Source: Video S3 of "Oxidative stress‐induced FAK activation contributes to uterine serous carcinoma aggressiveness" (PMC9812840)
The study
The authors compare tyrosine kinase activity in two types of human endometrial tumour, then use cultured cells, spheroids and mouse xenografts to test what FAK, a cytosolic tyrosine kinase found at cell adhesion sites, does in uterine serous carcinoma.

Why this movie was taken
It is one of a set of single-cell tracking movies of ARK-1 cells, a human uterine serous carcinoma line, with control and defactinib (another FAK inhibitor) movies alongside. Here the cells are treated with 10 µM PF-573228, a FAK inhibitor. They were seeded sparsely in a 96-well plate so that individual cells could be followed separately from population growth. Single grey transmitted-light panel, no fluorescent marker, 20× objective. The methods state one image every 20 min for 20 h; the file has 73 frames, which at that interval would be about 24 h, so the exact duration is unsure. No clock or scale bar is visible in the frames supplied.

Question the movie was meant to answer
How do individual ARK-1 cells move, and how fast and far, in the presence of this FAK inhibitor?

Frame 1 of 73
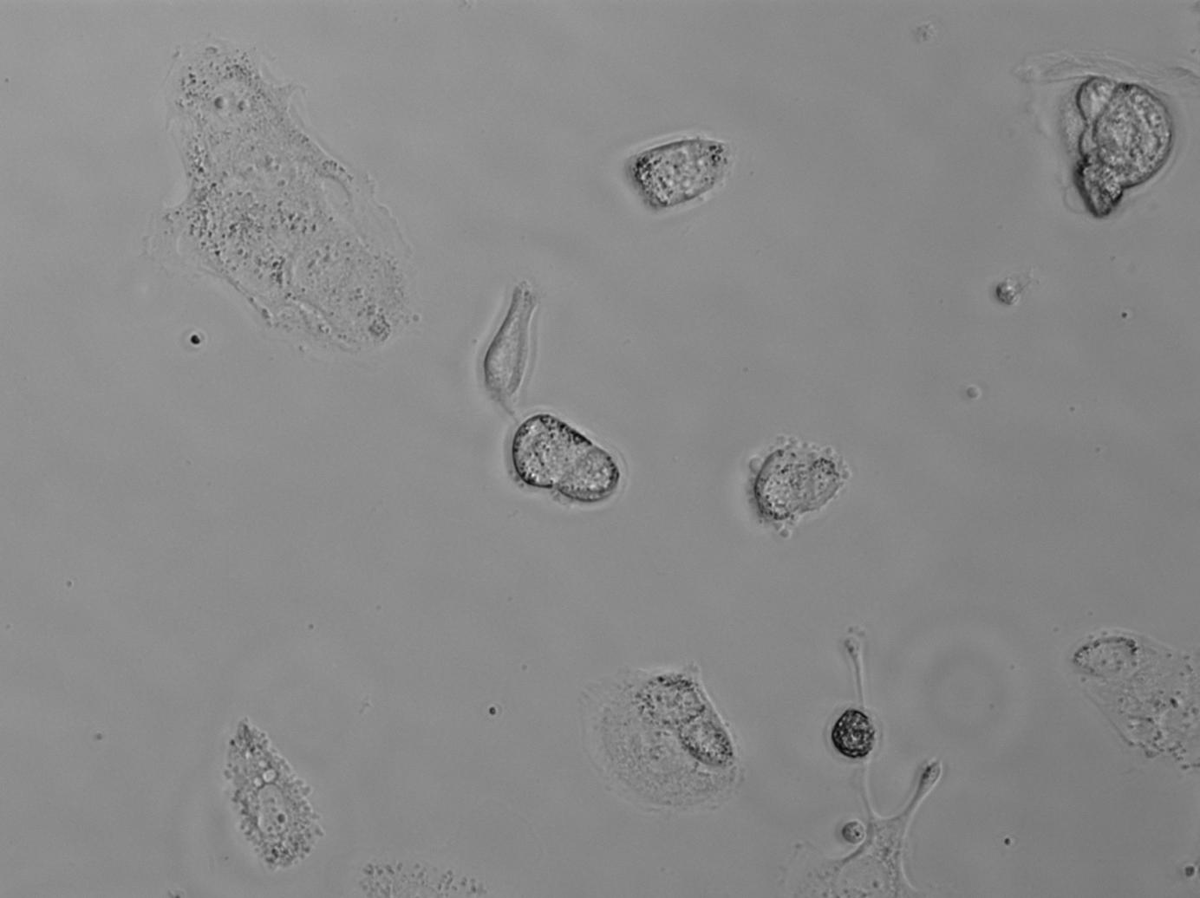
Each ARK-1 cell here has to pull itself across the plastic on its own. Actin polymerisation pushes out a lamellipodium, integrins anchor it to adsorbed matrix, actomyosin pulls the body forward, and the rear adhesions must let go. FAK sits in those integrin adhesions; in other cells it autophosphorylates on Tyr397, recruits Src, and signals through paxillin and p130Cas to Rac and Rho, which speeds adhesion turnover. PF-573228 blocks its kinase activity but leaves the protein as a scaffold, so the test is whether cells can still attach and protrude but travel less far.

At the outset the population is adherent but very uneven. Several cells are flat, with thin margins: the cluster of touching cells at upper left, and a fan-shaped group whose broad lamella holds a nucleus-like area of its own beside a thicker granular body, so it is probably two overlapping cells rather than one polarised cell. Others are thick and compact, including a closely joined pair, possibly recent daughters, linked by a thin strand to a spindle-shaped cell. One cell is fringed with small blebs, probably from cortical contraction, and near the lower edge another extends long, narrow processes, perhaps retraction tails. This variety cannot yet be credited to the drug, since recent seeding, division or stress could produce it, and one frame says nothing about speed.

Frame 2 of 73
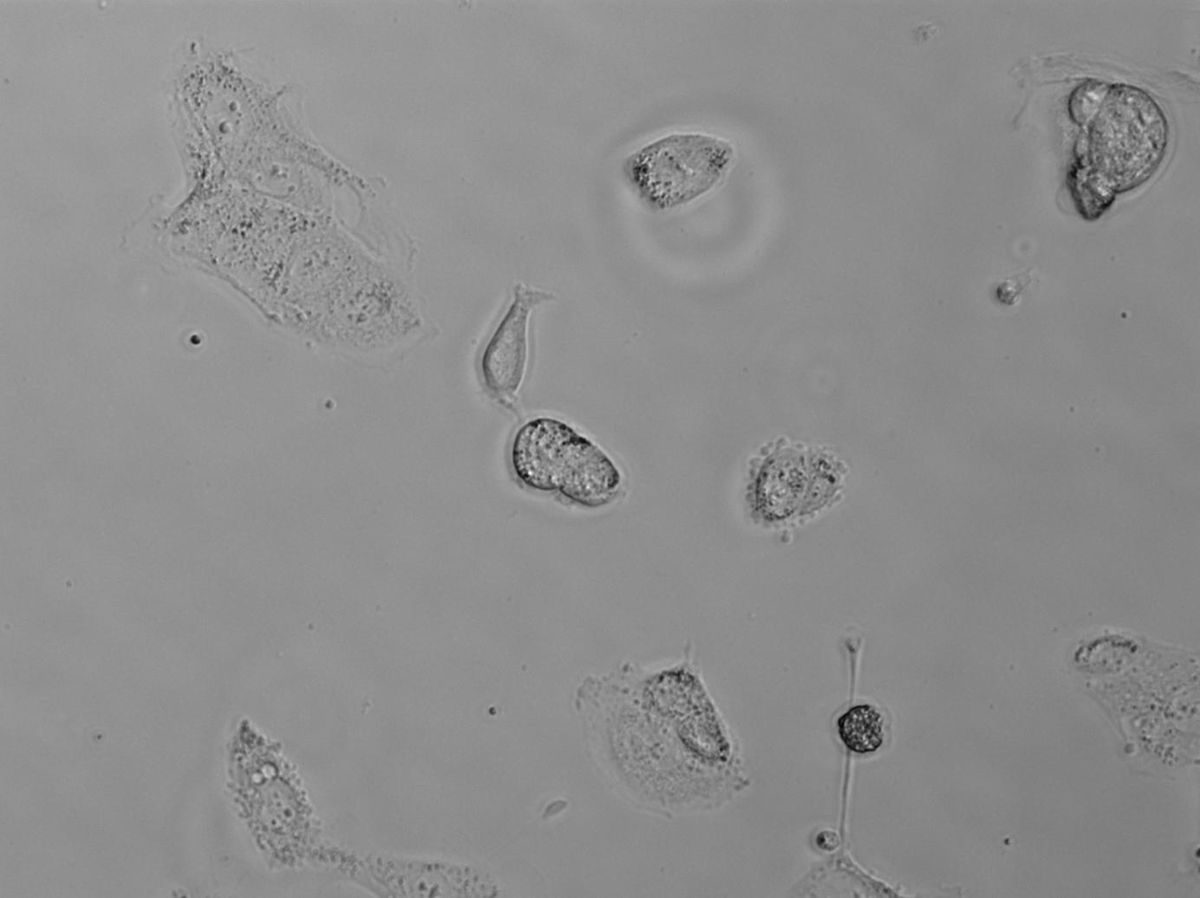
Adhesions can still be made and broken with the inhibitor present, but in this first interval (about 20 min if the stated rate holds) the cells mostly reshape where they sit. At the lower edge, the cell with long processes has lost its club-tipped arm and its body has drawn back. Its other arm, running past a dark rounded cell, still holds at its far tip and is now pulled straight. One anchorage probably released under actomyosin tension while the other resisted, which supports reading these processes as retraction tails.

Protrusion continues too. The spindle-shaped cell has spread a small foot at its free end, and a cell at the bottom edge now reaches the elongated cell at lower left. The fan-shaped pair reworks its lamella margin into spikes, yet its thick body scarcely moves, and the joined pair and blebbing cell also stay put. One interval without the control cannot show whether FAK inhibition causes this.

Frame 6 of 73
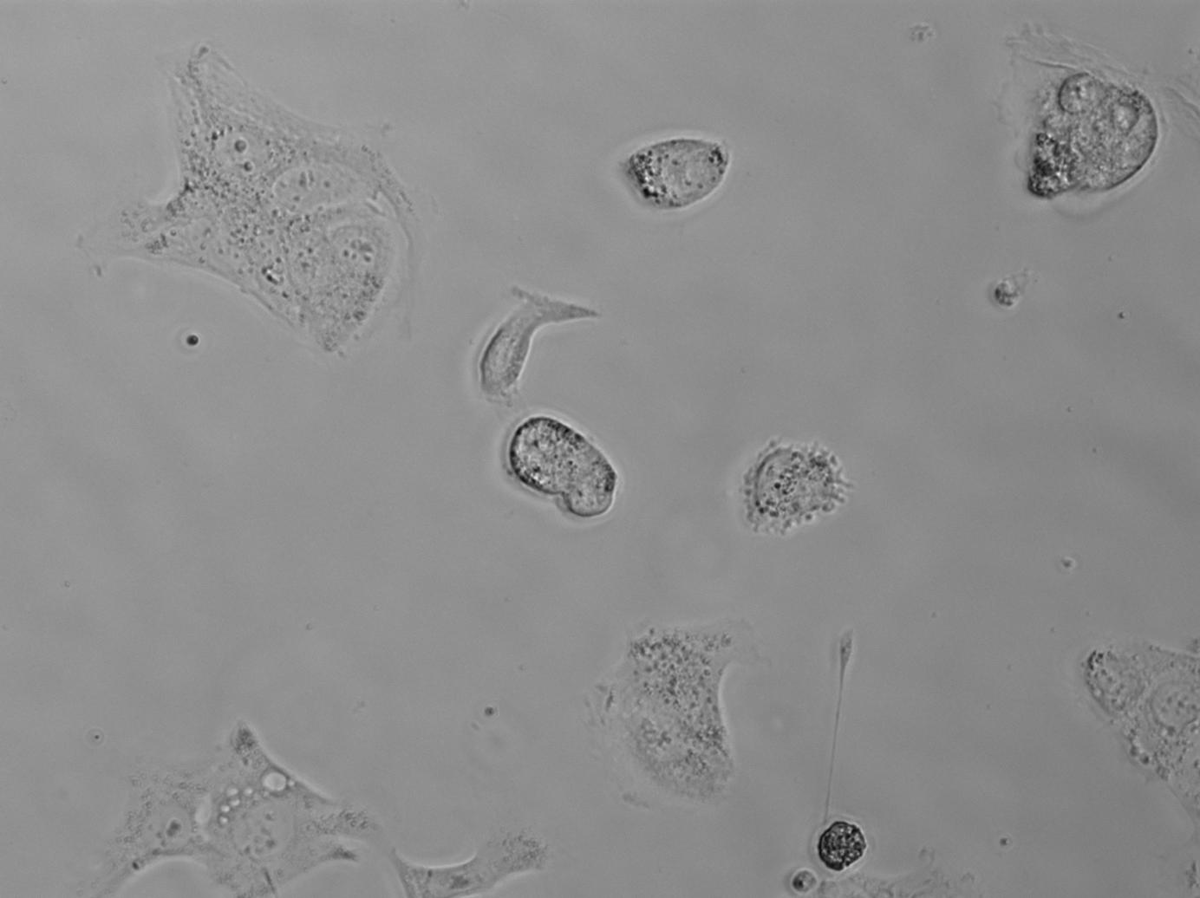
FAK inhibition leaves these cells able to attach, spread and, in one case, crawl in. Over about 80 min, if the stated rate holds, thick cytoplasm flattens into lamella, presumably through actin-driven protrusion on new integrin adhesions. The fan-shaped pair's compact body thins and its granules disperse as new lamella spreads from the formerly thick end. At lower left, the elongated cell loses its bleb-like fringe and flattens, and a second, nucleated cell moves in from the lower edge in frames 3–5 to join its other side, so the broad sheet there is now several cells in contact. The upper-left cluster sends out a pointed arm without travelling far.

The spindle-shaped cell turns its small foot into a long pointed protrusion while its link to the joined pair thins. The dark rounded cell slips along the strand, mostly between frames 3 and 5, then slows, while the strand's far tip holds. The strand below it shortens as the parent cell withdraws from view, so it is probably being towed rather than crawling. The joined pair and the blebbing cell reshape in place, so protrusion and displacement are separable here, though the inhibitor's share needs the control.

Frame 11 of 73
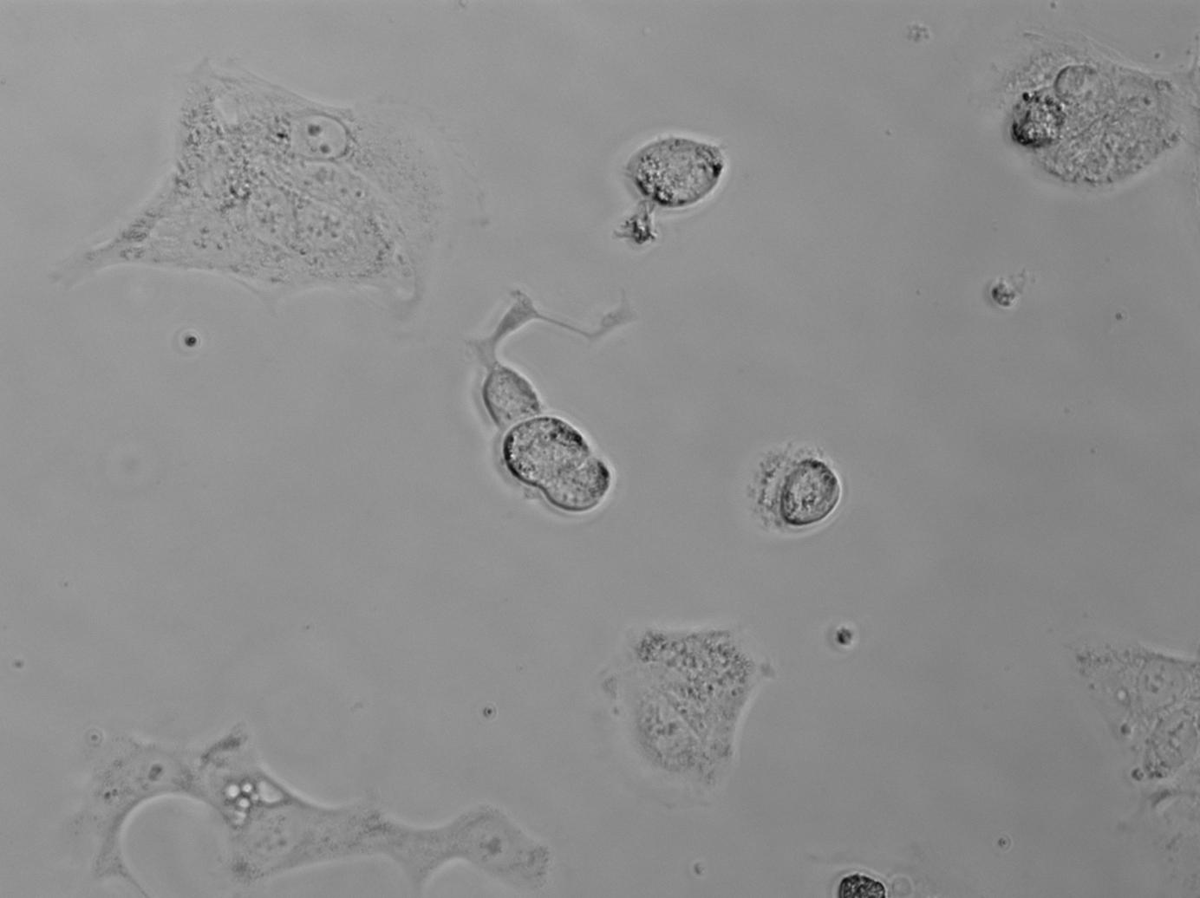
The clearest change is how these cells spend their contractile force with the inhibitor present. The spindle-shaped cell's body withdraws from its pointed protrusion and by frame 9 abuts the joined pair, while the protrusion is drawn into a thin, branched process still fixed to the plastic. Extension therefore did not become forward travel.

The dark rounded cell stalls around frame 7, then moves on away from its anchored tip as the strand thins to a thread in frame 9 and vanishes by frame 10, leaving a small remnant in place. The strand probably broke or retracted before its adhesion released. Slow adhesion turnover under FAK inhibition would fit, but untreated cells also leave such fragments.

The blebbing cell resolves, between frames 8 and 9, into a smooth, thick body beside a flat granular skirt, either one cell contracting or two overlapping. Meanwhile the upper-left cluster spreads a broad lamella and draws out its pointed arm. The thick mass at upper right separates into a spreading sheet and a dark, vesiculated body at its margin, perhaps a dying cell. The compact upper-centre cell pushes out a ragged tuft by frame 11. Spreading continues, with modest displacement.

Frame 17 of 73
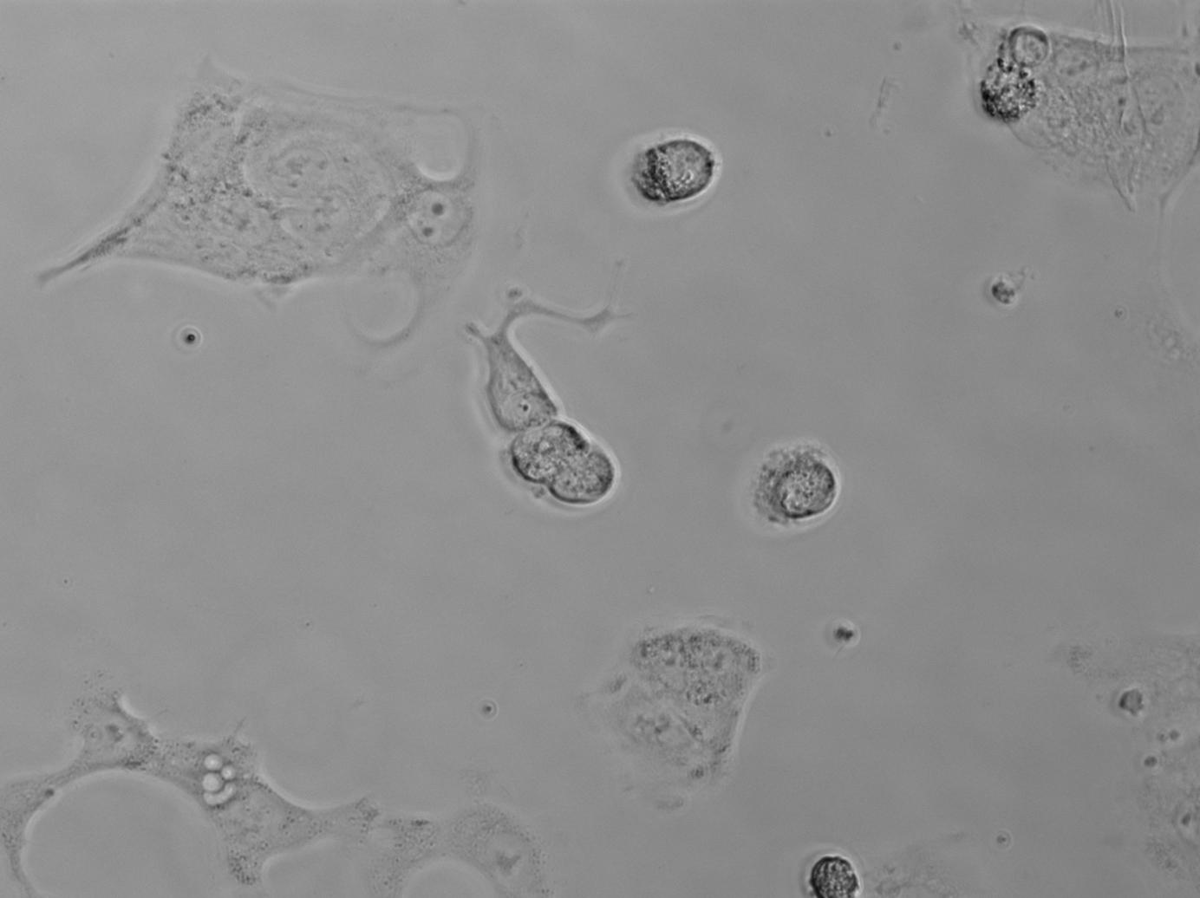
Migration is not abolished by the inhibitor. One cell in the upper-left cluster carries its nucleus, recognisable by its prominent nucleoli, about two and a half nuclear lengths across its neighbours to their outer edge in about two hours, if the stated rate holds. It now spans two curved arms with concave margins between them, the shape expected when actomyosin tension pulls membrane inward between fixed adhesions. My "modest displacement" therefore does not hold for every cell. The cluster's opposite arm narrows while its tip creeps outward by about half a nuclear length, so it is extending as well as tightening.

The spindle-shaped cell partly reverses its withdrawal: its body flattens and lengthens back along the branched process, which evidently stayed a usable attachment. The joined pair stays put behind a sharper cleft. The compact upper-centre cell absorbs its ragged appendage by frame 17 and rounds up without travelling, while the skirted cell also holds its place. Motility is thus very unequal under one dose, so cell state or contacts probably matter too.

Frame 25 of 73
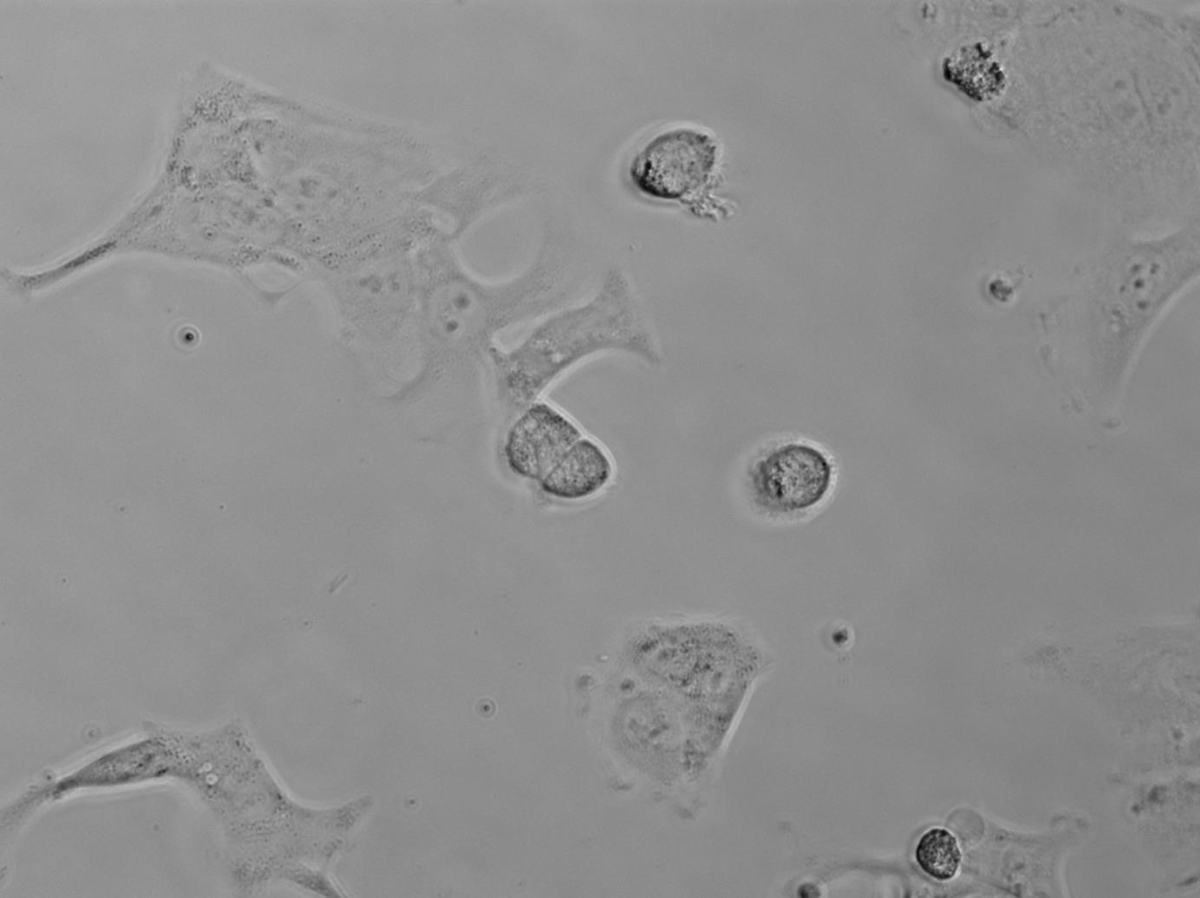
With FAK inhibited, the spindle-shaped cell turns an old attachment into a leading edge: its body pours into the branched process, which widens by frame 21 into a broad lamella with concave, tension-shaped sides. Its rear still holds the joined pair, so much of this is spreading rather than free travel. That pair's cleft smooths out around frame 20 and is clear again by frame 25, probably a reversible tightening of cell–cell contact.

The nucleoli-marked cell of the cluster keeps advancing, its nucleus moving about one and a half nuclear lengths further, and its lamella reaches the spindle-shaped cell. A new cell crawls in from the right edge, nucleus included. The cluster's opposite tip goes on moving outward.

At lower left, a bridge between cells thins to a strand in frame 22 and is gone by frame 23, one partner leaving view. On the other side of the remaining cell, its nucleated left neighbour gathers itself into a thick spindle and starts to shift toward it. The compact upper-centre cell only pushes out a blebby tuft, and the skirted cell stays put, so motility remains sharply unequal.

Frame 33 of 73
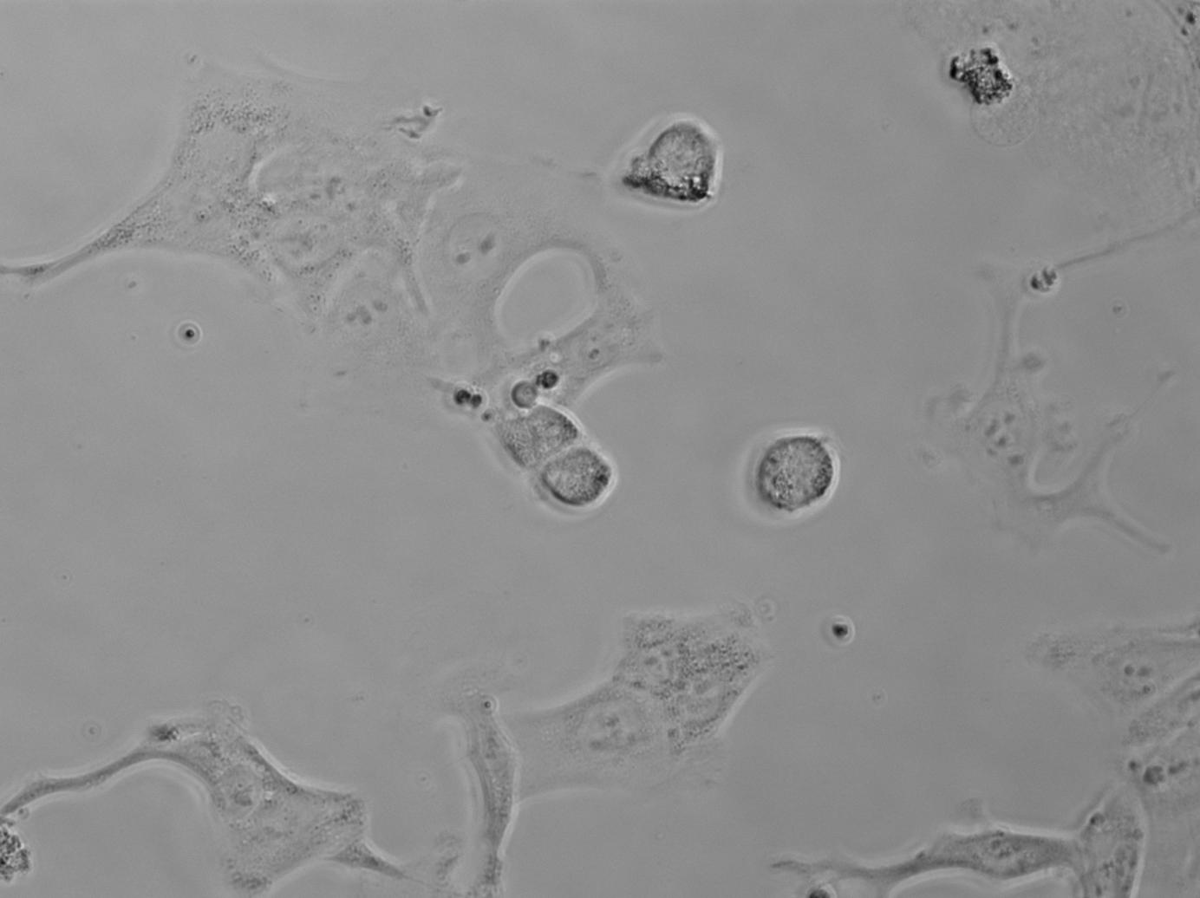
Under the inhibitor, some cells still complete the full crawling cycle, including rear release. The cell that entered from the right edge carries its nucleus about three nuclear lengths, mostly before frame 30 (about 100 min at the stated rate). It then nearly stalls and grows branched arms, having drawn a thin tail behind it, so persistence rather than speed may be what falters here.

At lower left, the thick spindle moves onto the broad lamella of its neighbour and leaves a thin tail. Two nuclei now lie side by side there, so this is a nucleus-bearing cell advancing over or against another, and the two form a tight pair. Another cell enters from the bottom edge, touches the fan-shaped pair by about frame 29, then narrows while the pair's smoother member spreads toward it.

The nucleoli-marked cell's lamella shrinks the gap beside the spindle-shaped cell, then the gap reopens as a smooth oval, probably under tension. Dark vesicles appear beside the joined pair by frame 26, shed or settled, but the pair stays intact and its cleft fades and returns again. The compact upper-centre cell resorbs its tuft without travelling.

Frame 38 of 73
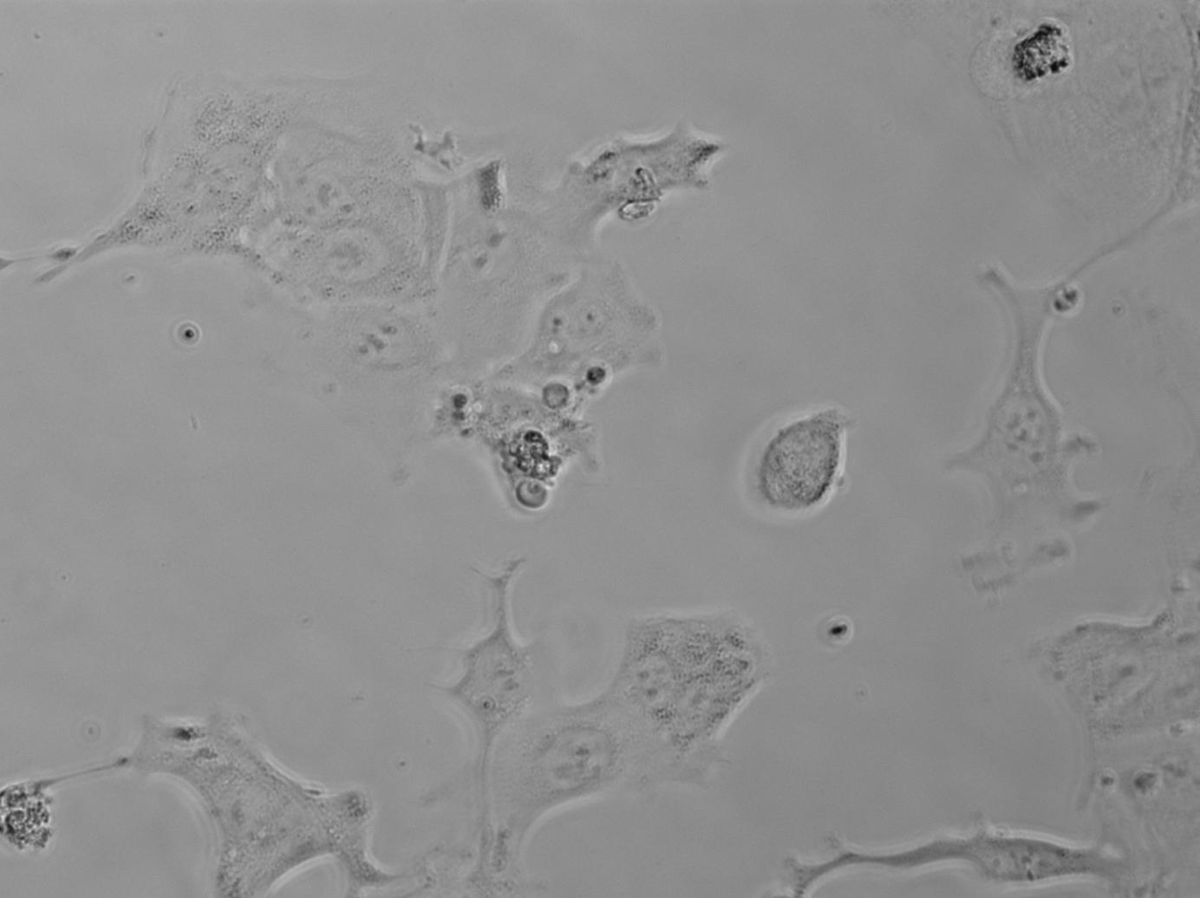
Under constant FAK inhibition, cells that had looked immobile switch state, so rounding here was not permanent loss of adhesion. The compact upper-centre cell pushes a granular arm onto the cluster by frame 35, then flattens into a lobed sheet. A granular patch stays on the cluster, perhaps its advancing edge or a severed tip. The isolated round cell also lengthens to a point by frame 38.

The joined pair's members diverge. The upper one flattens from frame 36, while the lower stays smooth and round until frame 37, then within one interval becomes a knot of dark vesicles with a bleb. That could be a sudden bout of cortical blebbing or the start of apoptosis; one frame cannot separate them, and nothing here reports caspase activity or FAK survival signalling.

The oval gap closes by frame 36 as lamella fills it, so adhesion and protrusion overcame the tension. The bottom-edge cell crawls along the fan-shaped pair, its nucleus advancing behind a branched front and trailing a long tail. The right-edge cell resorbs its branched arms, its nucleus hardly moving, and spreads a ruffled foot.

